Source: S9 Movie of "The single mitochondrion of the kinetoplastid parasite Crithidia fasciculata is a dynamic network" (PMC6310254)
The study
Each cell of this mosquito parasite has a single mitochondrion, with its mitochondrial DNA collected in one structure, the kinetoplast DNA (kDNA). The authors follow the shape of the mitochondrion through the cell cycle in fixed and living cells.

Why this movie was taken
It shows a rosette of living, adherent, non-motile cells (haptomonads) expressing mitoGFP, a GFP targeted to the mitochondrial matrix (green). No drug treatment is mentioned. The kDNA is not stained; in this paper its position is inferred from a dark spot surrounded by a small loop of mitoGFP signal. Expression varies from cell to cell. The cell of interest is the upper middle one, which is dividing; its anterior end faces down. Single panel; each frame is a deconvolved maximum projection of a confocal Z-stack. The frame interval and scale are not stated for this movie, and no clock or scale bar is visible in the first and last frames.

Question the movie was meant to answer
What happens to the mitochondrion and the kDNA region in a dividing living cell, and with what timing?

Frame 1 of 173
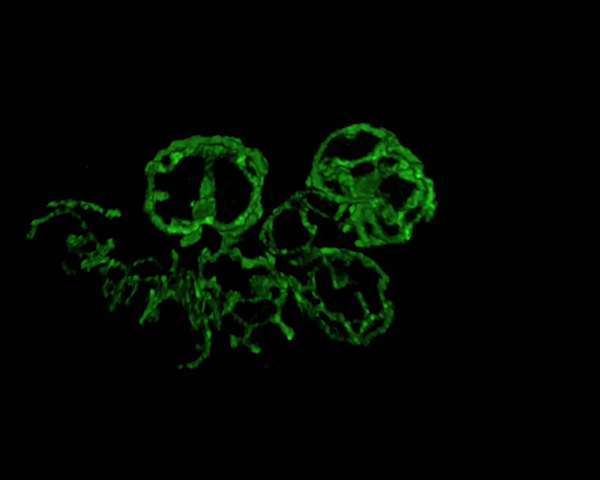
Each of these Crithidia cells carries one mitochondrion, a branched network of tubules and sheets lying mostly beneath the cell surface, and mitoGFP fills its matrix. The nucleus and cytoplasm exclude the marker and stay dark. The mitochondrial genome sits in one place, the kDNA disk; in Trypanosoma brucei this disk is tethered through both mitochondrial membranes to the flagellar basal body, so separating basal bodies draw the replicated kDNA apart [PMC5764417]. A dividing cell must therefore split both its single genome structure and its single organelle, and the movie asks in what order and how fast.

The dividing cell still appears to hold one continuous mitochondrion: a thick, almost closed peripheral ring, joined across the middle by a strand running from the posterior side toward the anterior. Its hollow interior suggests that the projection holds mainly mid-cell planes, so the ring is probably a section through the cortical network. Near the anterior end the midline strand widens into a compact patch with a brighter rim and dimmer centre, probably the loop around the kDNA. I see one such patch and no clear pair, so kDNA segregation is probably not complete, although projection could superimpose two. No cleavage is evident, but the plasma membrane is unlabelled, so cytokinesis can only be judged from mitochondrial shape. The dimmer, finer networks in several neighbours partly reflect variable expression.

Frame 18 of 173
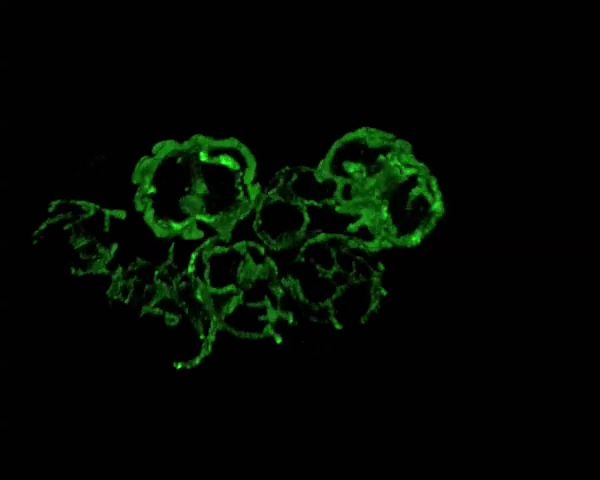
The dividing cell keeps one apparently continuous mitochondrion, but remodels it before any visible split. The presumed kDNA patch is mobile: it swings to one side of the midline strand, then to the other and back again, and at times broadens across both sides, always on the anterior part of that strand. I see no lasting pair, so it most likely still surrounds a single kDNA region, although its broader moments could include replicated kDNA not yet parted.

The thick peripheral ring persists while the midline strand, robust at first, becomes fainter toward the posterior end. Beside it, a bright inner branch becomes distinct late in the interval, suggesting that matrix-filled tubules are moving or being redistributed; cell tilt could contribute. The mitochondrial margin in front of the patch stays indented between two lobes, as it already was at the start. That could reflect early anterior furrowing or simply the flagellar pocket region, since the plasma membrane is unlabelled.

Fainter neighbours remodel too: the cell beside it rearranges its branches around a rounder loop, and the one below that alters its strands. Such remodelling is therefore not specific to this division. Fusion and fission are plausible, but overlapping tubules in projection could mimic both.

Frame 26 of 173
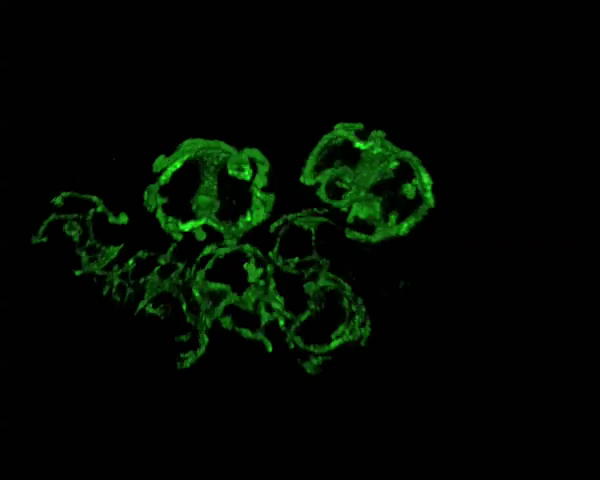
The dividing cell keeps its mitochondrion as one apparently continuous network while shifting matrix within it. The presumed kDNA region briefly shows its clearest signature so far, a small dark-centred loop at the tip of the patch, swung to one side of the midline strand. It then turns irregular and compact again, still single, so I see no segregation yet.

The midline strand, which had faded toward the posterior, is again broad along its length by the end. The fading was therefore reversible and does not show that this connection was being cut. Meanwhile the bright inner branch on the other side, first an arc linked to the peripheral ring, becomes a compact body near the posterior shoulder. It may have retracted or folded, though tilting of the cell could foreshorten it. The anterior indentation persists without clearly deepening, so cleavage progress cannot be claimed.

The fainter neighbours shift and the bright neighbour reorients, exposing a loop and more open spaces in its network. This suggests that rosette cells can pivot while attached, which accounts for some of the apparent remodelling.

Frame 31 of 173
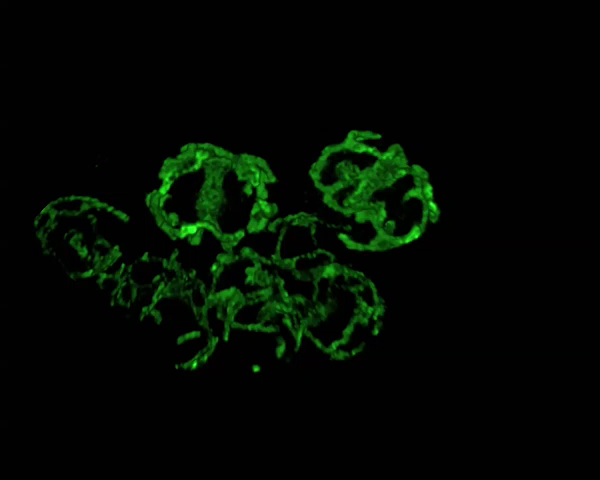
The dividing cell continues to reshape its mitochondrion without splitting it. The compact inner branch at the posterior shoulder opens into a small loop, then broadens and merges with the peripheral ring. This is probably a tubule curling and flattening back onto the cortical network. A loop with a dark centre resembles the kDNA signature, but its posterior position and short life argue against that reading. The midline strand stays broad, while the presumed kDNA patch rounds, lengthens and finally blends into it, still with no stable pair.

By the end, the peripheral ring looks open on one anterior flank. It is too early to call this fission, because several cells change together at that moment: the faint neighbour farthest to the side now shows a wide rounded outline, and the bright neighbour shifts and looks more two-lobed. Rosette movement or a change in the captured depth could explain this. The bright neighbour's inner loop had already been rearranging, so its remodelling is not all due to that shift.

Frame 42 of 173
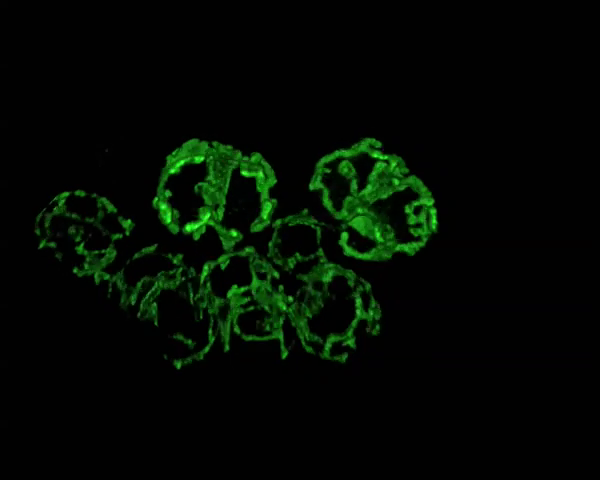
The dividing cell still shares one mitochondrial network between its two halves, while its presumed kDNA region keeps swinging across the midline strand. A dark-centred loop shows on one side, the patch then bulges to the other, and by the end a small curl is back on the first side. I see only one at a time, so segregation is not evident.

The gap in the ring's anterior flank is bridged only weakly and briefly in the middle of the interval, then opens clearly and stays open; by the end a second gap is appearing on the opposite flank. Thin tubules may be breaking there, or dropping out of the imaged depth, so this alone does not show a division cut. The midline strand stays broad toward the posterior and is narrower toward the anterior at the end.

In the bright neighbour, an inner loop is reshaped into a stalk with a rounded end, which first points sideways and then swings toward the posterior-side rim while its base stays joined to the central mass. It resembles the mobile, presumed kDNA loop of the featured cell, though an ordinary mobile tubule is possible. This neighbour is two-lobed with a seam running in from its anterior indentation, so it may be dividing as well.

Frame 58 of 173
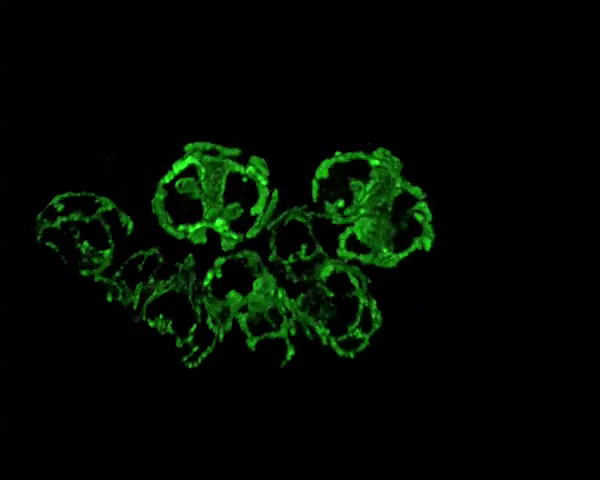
The dividing cell appears to separate its kDNA region into two in this interval, while its halves stay on one mitochondrial network. The presumed kDNA patch first hangs on one side of the anterior midline strand, spreads across it, swings to the other side and is drawn out. Small lobes then stand on both sides, a dark-centred loop persists on the gap side for several frames, and by the end each half holds a loop. The two are still unequal and set at different levels, so I call this probable rather than certain.

The midline strand stays broad from posterior to anterior. At the anterior end, the crossbar becomes a clear arch over a rounded notch with a lobe on either side. The notch persists without obviously deepening, which fits early furrowing or a flagellar pocket region, but the organelle is not yet cut. Gaps where the crossbar meets the peripheral ring come and go: by the end one flank is bridged and the other gap has narrowed. This suggests reversible contacts, or tubules entering and leaving the imaged depth. The bright neighbour's stalked loop, dark-centred at times, similarly persists and then folds toward its central mass.

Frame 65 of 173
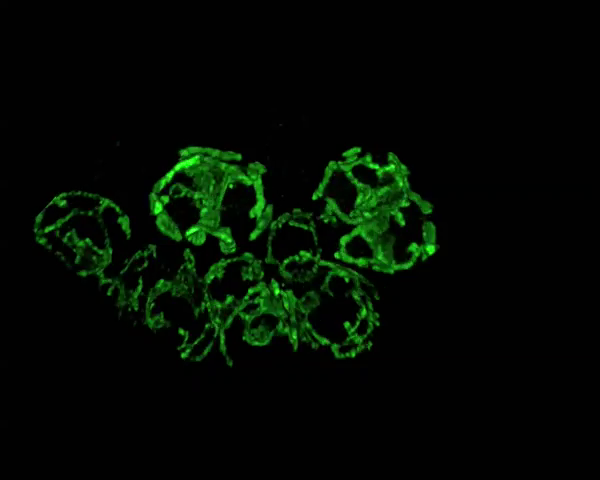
The dividing cell now shows the best evidence that its kDNA region has divided: a matched pair of dark-centred loops, one in each half. They sit nearly level on either side of the anterior midline strand, each on a thin stalk, and look joined by a thread of matrix crossing that strand. The pair recurs through much of the interval, so it is unlikely to be chance overlap. Without a DNA stain, paired mobile tubule ends remain possible.

The loops are not fixed. One reaches the peripheral ring and falls back as a faint curl, while its partner sometimes drops from view, probably out of the imaged depth. Such movement does not argue against kDNA: in another dividing haptomonad of this study, small matrix loops in the two halves also change position from frame to frame. Basal-body movement could carry them, but nothing here reports it. The mitochondrion itself is still shared, so the genome region seems to separate before the organelle.

By the end, gaps reopen on both flanks between the anterior crossbar and the ring. Similar gaps have closed before, so this is not yet division.

The neighbours remodel too. In the bright cell, the inner loop is lost and the network opens. In the faint round cell, a knobbed stub shortens and merges into an arched strand, probably a retracting tubule.

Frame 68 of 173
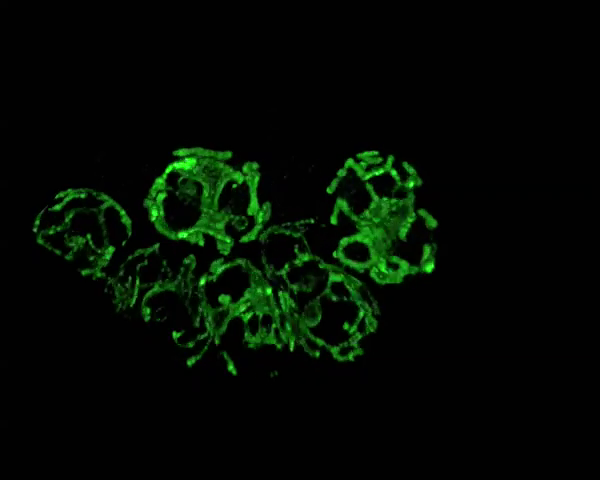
The dividing cell keeps its presumed kDNA loops in opposite halves while its peripheral network reseals on one side. Beside the anterior midline, a stub on one side grows out and rounds into a small loop with a dark centre, where one member of the pair had been. In the other half the curl lies farther back, among a tangle of faint tubules, so its identity is less certain; it may be the partner loop swung posteriorly.

The anterior crossbar reconnects with the ring on one flank and stays connected, while the opposite flank still has a narrow gap. This again favours reversible tubule contacts over a progressive division cut. The midline strand also changes from a broad band to an hourglass with a slimmer middle, probably because matrix shifts toward its ends. It has thinned and recovered before, so this is not yet scission.

The bright neighbour bends a long peripheral tubule into a thick hook while its central mass persists.

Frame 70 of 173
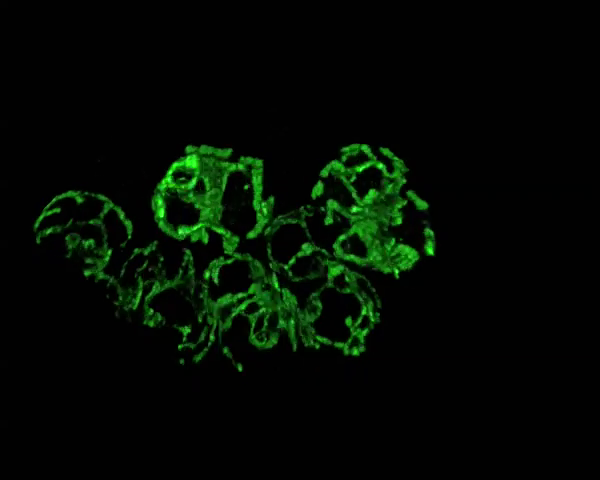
The dividing cell builds a new bridge within one half of its mitochondrion while the two halves stay joined along the midline. The faint posterior curl first links to the midline by a thin strand, then a bright, thick-walled loop appears against the peripheral ring, with a broader link to the midline strand. Probably a free tubule has contacted and fused with its neighbours, although overlap in projection could look similar. The thick wall and broad peripheral attachment suit a tubule better than the small kDNA loop. The hourglass middle fills out again, so its thinning was not scission.

In the other half, the small dark-centred loop briefly stands out on a short stalk from the anterior midline and then drops from view. The stalked form matches the paired loops seen earlier. A single-frame disappearance could mean that it moved over the midline strand or out of the imaged depth, so it does not count against kDNA. The peripheral tubule there appears to reconnect posteriorly, but its anterior gap remains.

The bright neighbour's hook gives way to a broad, paddle-like lobe against its central mass, perhaps by folding or flattening into a sheet.

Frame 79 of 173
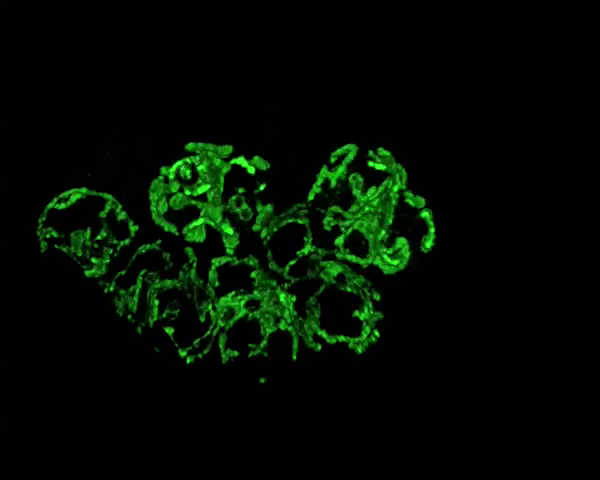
The dividing cell keeps its presumed kDNA regions on opposite sides of the midline while the peripheral network of one half breaks up. Stubs with rounded ends stand on both sides of the anterior midline early in the interval and again at the end, when one half holds a knobbed stalk and the other a pair of tiny dark-centred rings. Their level and opposition match the earlier paired loops. The two rings in one half may be one twisted loop, or a kDNA loop beside a curled tubule; without a DNA stain I cannot tell.

In the half that already had an anterior gap, the long flank tubule thins and loses its middle, leaving an anterior piece with no visible link. A posterior arm then regrows or reconnects to the midline, and scattered spots appear inside. This is the most fragmented the organelle has looked, probably from fission and retraction, though strands below detection or outside the imaged depth could still join the pieces. The midline strand and anterior crossbar hold.

The other half's flank opens beside the crossbar, a gap that also fluctuates. The crossbar's two lobes thicken around a clearer notch, which fits furrowing but remains unproven. The bright neighbour opens its outer network and curls its paddle into a hook.

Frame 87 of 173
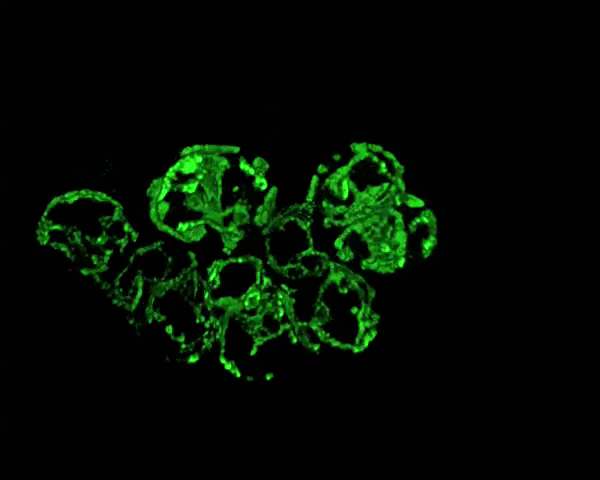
The dividing cell continues to hold a presumed kDNA loop in each half while it rebuilds one flank and leaves the other broken. From the anterior midline, a stalk with a rounded end reaches almost to the isolated flank piece in one half, and a stalked loop stands opposite it in the other. Both lengthen, shorten and reappear at about the same level, which supports two separated kDNA regions more than chance tubule tips, although no DNA stain confirms it.

In the more intact half, the flank rejoins the anterior crossbar early and stays joined, so that gap too was reversible, and the inner tubules thicken into broader patches. In the broken half, the posterior arm now seems cut off from the midline and shrinks to a beaded cluster, and the anterior flank piece remains isolated.

The midline strand and crossbar still join the halves, and the notch does not clearly deepen. The bright neighbour rejoins much of its posterior rim as an arch and folds its hook into a compact mass.

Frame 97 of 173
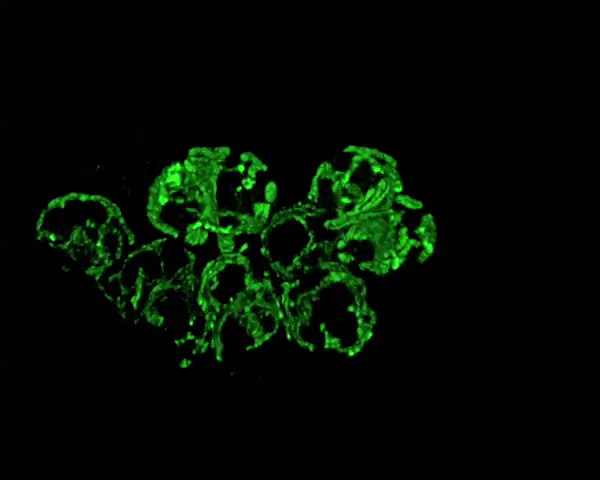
The dividing cell repairs much of the broken half of its mitochondrion while presumed kDNA loops recur in both halves. Early on, a dark-centred loop stands in the more intact half, then a small loop projects sideways from the swollen midline into the broken half; later, rings are visible on both sides together. Their repeated return beside the anterior midline supports kDNA that has already separated.

The anterior crossbar extends across to the isolated flank piece and stays joined to it, probably by tubule extension and fusion. A strand briefly rises from the crossbar toward the posterior cluster and then disappears, while a thinner link runs from the midline to that cluster by the end. The flank itself remains split, with one oval piece still apparently separate.

The other half meanwhile opens a gap between its flank and the crossbar, so that rejoining was reversible. Because one side reconnects as the other opens, these peripheral breaks do not yet show progressive division. The midline persists and the notch does not clearly deepen.

The bright neighbour rejoins one flank as an arch, and its central mass resolves into nearly parallel bands, perhaps folded sheets or aligned tubules.

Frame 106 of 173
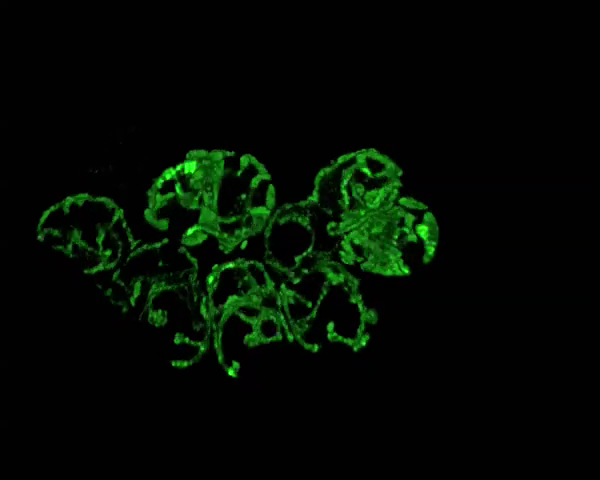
The dividing cell rebuilds the broken flank of its mitochondrion from the posterior side while both halves stay joined along the midline. The beaded posterior cluster becomes a smooth, curved arm that extends anteriorly, and the oval piece beside it ends up close to, or touching, both the arm and the anterior flank. This is probably tubule growth with fusion, so the earlier breakage looks largely reversible. The thin link from midline to cluster is gone, leaving a posterior gap.

Presumed kDNA loops are again visible in both halves early on. In the rebuilding half, a strand parallel to the crossbar carries a rounded end, draws back to a small loop beside the midline, disappears, then seems to return as a thin bridge. In the other half, a faint dark-centred loop hangs beneath a cross-strand from the midline, and a ring later lies against the midline. The cross-strand thickens into an arch, then gives way to a posterior loop, while the anterior flank gap stays open. The two crossbar lobes persist, but the notch does not steadily deepen.

The bright neighbour's parallel bands merge into a broader mass and its posterior rim closes.

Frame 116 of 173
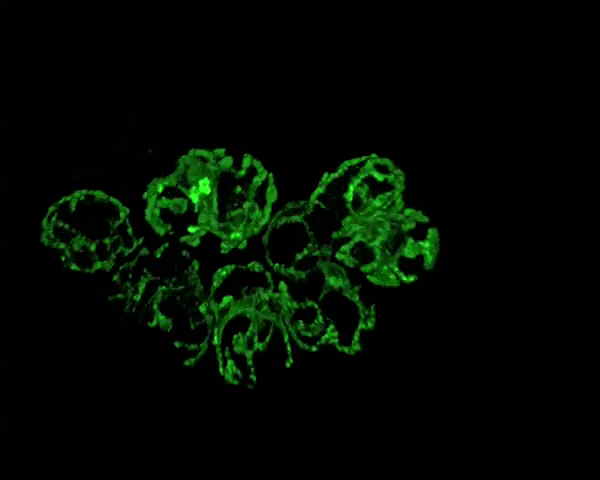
The dividing cell concentrates matrix beside its midline and rebuilds the long-broken flank while keeping its halves joined. In the other half, a thick-walled loop rounds up near the posterior end, then collapses against the midline into a compact, bright mass. This is probably a folding or coiling tubule, since it is larger and more posterior than the presumed kDNA loops, though overlap in projection could add to the brightness. By the end, a small ring in the rebuilding half and a round-ended stub in the other lie at similar anterior levels, consistent with separated kDNA regions.

The broken flank first forms two parallel bands, and by the end its pieces make a nearly continuous side reaching the crossbar. Its posterior gap narrows but stays open. A strand near the crossbar briefly encloses an oval space, which gives way to a broader, sheet-like area. On the opposite side, the flank-to-crossbar gap remains and that crossbar lobe shrinks, so the two-lobed notch becomes less distinct, which weakens the case for steady furrowing.

The bright neighbour breaks and rejoins its posterior rim and opens a window in its central mass.

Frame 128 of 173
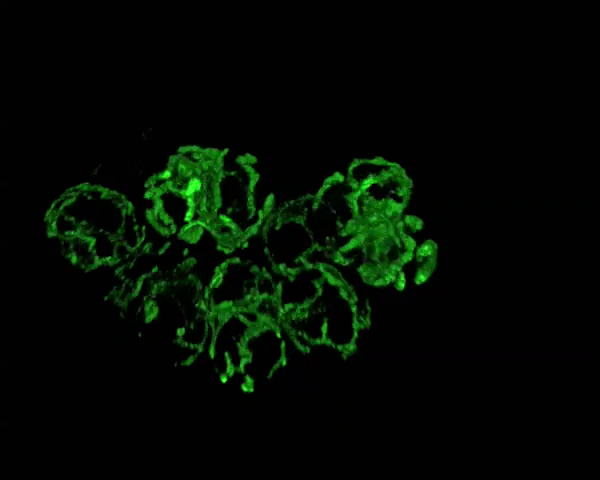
The dividing cell unfolds its concentrated matrix along the midline and restores the two anterior lobes of its mitochondrion, with both halves still joined. The compact bright mass lengthens toward the anterior into a thick strand that almost reaches the crossbar, which supports a folded tubule straightening out.

The shrunken crossbar lobe broadens into a fan under a thin arch, so the weakened notch was temporary. In the opposite half, a small dark-centred ring first stands beside the midline, probably that half's kDNA loop. The anterior lobe there later encloses a dark oval that persists for several frames and then narrows; it could hold the same loop or simply be a gap between tubules. No equally clear partner is visible at the same time, so this interval adds little to the earlier evidence for two kDNA regions.

The rebuilt flank breaks again: its oval piece separates, shortens, then appears to join a crossbar arm that extends toward it, leaving the posterior arm free-ended. Repair here was therefore reversible.

In the bright neighbour, a side piece comes to lie apart and the long rim breaks abruptly at the end, though cell tilt could add to both.

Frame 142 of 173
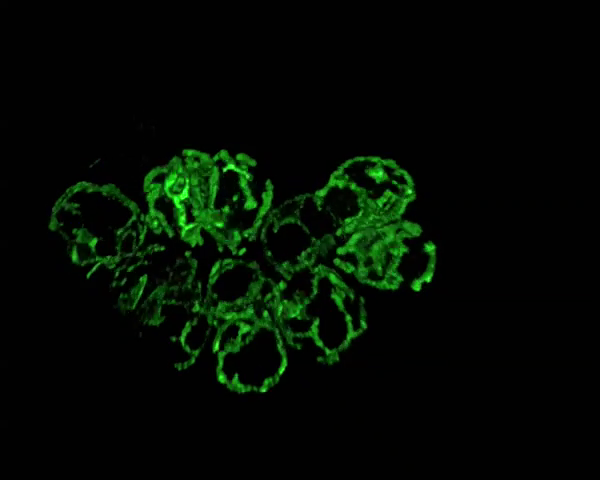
The dividing cell swaps connections along its broken flank and restores a posterior bridge, with its halves still joined. The oval flank piece leaves the crossbar arm to join the posterior arm as a hook, then switches back, leaving the posterior arm free-ended again. This is probably tubule fission and refusion, although overlap could mimic contact. Farther back, a bright patch spreads into an arch linking that arm to the midline, closing the long-standing posterior gap.

Presumed kDNA loops again face each other across the midline in mid-interval, one clearly ringed and the other fainter, at nearly the same level. In the half with the bright mass, that mass then opens into a larger loop on a stalk that reaches the crossbar lobe. Its stalked form resembles a kDNA loop, but its thick, bright wall also fits an uncoiling tubule. The dark anterior oval in the other half opens up and disappears, so it was probably just a space between tubules.

By the end, the midline resolves into nearly parallel strands separated by narrow gaps. This could precede lengthwise splitting, but the strands still meet anteriorly and the midline has fluctuated before.

The lowest neighbour, which shows no sign of dividing, joins its free-ended tubules into an almost complete ring, so reconnection is not division-specific. The bright neighbour's long rim also rejoins.

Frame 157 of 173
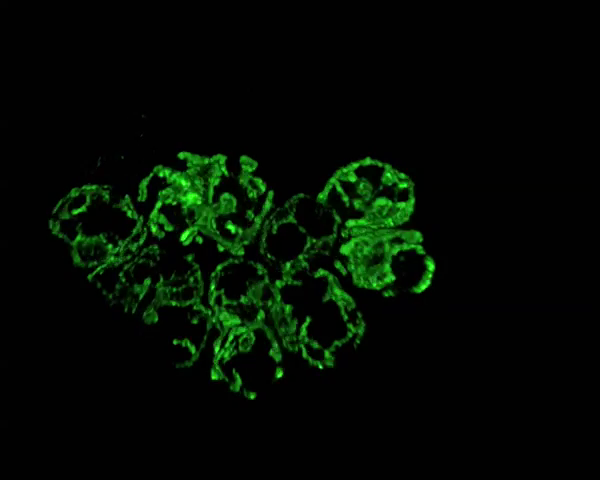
The dividing cell rejoins its long-broken flank to the anterior crossbar while the opposite half comes apart, so its halves remain joined but unevenly connected. The crossbar first sharpens into a thin arch, then extends into the flank as a smooth, continuous arm, probably through tubule extension and fusion. That half's posterior bridge opens again by the end.

In the other half, the stalked, dark-centred loop lasts for about ten frames, then loses its link to the crossbar, spreads briefly into a sheet against the flank and collapses into a compact mass as the flank splits. A dome and later a stalked loop appear beside the midline in the rejoined half. One presumed loop per half fits kDNA that has already separated, though the large bright loop could be a coiled tubule.

The parallel midline strands stay divided by a narrow dark seam for much of the interval. They still converge anteriorly on a branched junction, so a complete lengthwise split has not followed.

The lowest neighbour's ring breaks into free ends. The bright neighbour's side piece rejoins as a ring, and a narrow dark gap now runs almost straight between its two lobes. Another dividing cell in this study develops a similar gap before its halves part, so this neighbour is probably dividing as well, though two abutting cells could look alike.

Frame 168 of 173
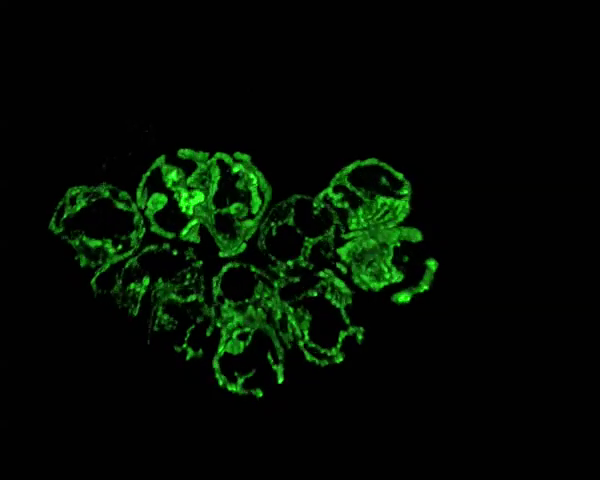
The dividing cell gathers its mitochondrion into two more distinct halves, still meeting along the midline. The long-broken half now has a smooth, nearly continuous side running from the anterior crossbar toward the posterior, so that repair has held so far. With its side of the midline it outlines a tapered, almost closed compartment. The other half reassembles its split flank into a curved arm with a swollen end, while matrix beside the midline balls up into a lobed, bright mass, probably a coiled tubule. The arm nears its crossbar lobe, but a small gap remains. The notch looks sharper, which fits furrowing, though the halves are not visibly severed.

A small ring on a stalk from the midline shrinks in the tapered half, then a thin stalk with a knob extends sideways, draws in and extends again. This repeats the behaviour of that half's presumed kDNA loop. A round, dim-centred patch briefly lies in the other half, but among bright tubules its identity is uncertain.

In the bright neighbour, the rejoined ring breaks early, leaving a rod apparently detached. Its seam stays sharp at first, then becomes less distinct where strands converge, so its lobes are probably not fully separate.

